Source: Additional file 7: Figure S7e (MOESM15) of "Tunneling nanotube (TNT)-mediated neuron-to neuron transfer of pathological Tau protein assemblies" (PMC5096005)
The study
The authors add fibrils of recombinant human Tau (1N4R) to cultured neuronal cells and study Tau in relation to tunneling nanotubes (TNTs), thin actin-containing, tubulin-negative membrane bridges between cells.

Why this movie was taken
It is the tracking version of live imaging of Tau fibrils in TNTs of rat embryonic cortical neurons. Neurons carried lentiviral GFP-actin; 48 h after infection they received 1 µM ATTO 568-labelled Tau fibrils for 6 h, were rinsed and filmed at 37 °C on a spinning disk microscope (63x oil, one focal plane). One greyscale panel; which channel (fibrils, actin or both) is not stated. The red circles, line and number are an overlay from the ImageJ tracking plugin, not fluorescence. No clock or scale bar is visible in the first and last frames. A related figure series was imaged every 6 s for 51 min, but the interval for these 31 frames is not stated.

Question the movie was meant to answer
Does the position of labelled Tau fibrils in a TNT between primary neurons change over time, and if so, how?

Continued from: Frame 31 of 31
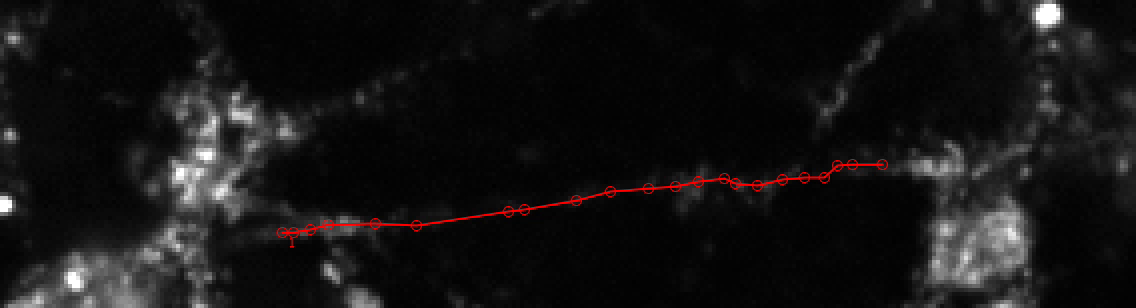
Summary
Tau-fibril cargo travels along a thin bridge from near a rounded cortical neuron toward another cell region, the lace-like cluster. The frame interval is unknown, so times are frame numbers. The first recorded step is unclear, but in frames 2–9 a distinct Tau spot advances step by step, crossing a Tau-poor stretch and the meeting with a rising process. It reaches the near edge of a larger patch and stalls there through frame 14, although the track is drawn about a third of a cell width ahead. It leaves at frame 15, runs into the thin middle stretch and advances again at frame 20. At frame 22 the track jumps a full cell width. The newly tracked spot crosses a patchy process by frame 25 and ends by frame 31 about half a cell width from the cluster's main body.

Both neurons keep their patterns and the larger patch moves only with the field, so the bridge is not being reeled in. Stop-and-go, one-way movement best fits motor pulling of fibril-bearing vesicles, probably myosin on actin if this is a TNT. Fibrils carried on the membrane surface remain possible.

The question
Yes, the position of Tau changes. The track covers about six widths of the rounded neuron in one direction, far more than the shared drift, with fast and slow steps and pauses. Frames 2, 5, 8, 15, 20, 23 and 27 show a Tau spot at or close to the tracked position; frames 11–14 show the longest real pause, at the near edge of the larger patch. Patches along the way brighten as the cargo arrives and fade as it leaves.

The signal matches the Tau channel of the two-colour recording of this field, in which a thin actin line runs beneath the Tau from cell to cell. Less certain is whether one particle made the whole journey: two Tau spots were present in frame 6 and again at the frame 22 jump. The absence of tubulin cannot be checked, speed is unknown, and neither exit from the rounded neuron nor entry into the cluster is clearly seen.

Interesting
First, more than one Tau particle moves. A slower spot leaves a bead in the thin middle stretch around frame 25 and travels toward the cluster, slowing after frame 27. It may be a second vesicle, or the original cargo left behind when the track jumped. I am fairly confident that it moves, but not which particle it is. Faster imaging, or photoconverting one spot, would settle this, and myosin or dynein inhibition would test the motor.

Second, the larger patch stays in place and cargo stalls at its near edge for several frames before leaving. It is a standing Tau deposit with actin-rich round bodies beside it, perhaps a varicosity or stalled vesicles that slow transport without blocking it. The stall is clear, its cause is not. Membrane and lysosome markers would help identify it.

Third, a very bright particle beyond the rounded neuron jumps between frames 3 and 4, stays near one place, moves sideways again around frames 20–22 and is gone from view after frame 25. It could be a vesicle making separate runs, or a loose aggregate. The jumps are fairly clear, their cause is not. Quenching extracellular fibril fluorescence with trypan blue would separate these.

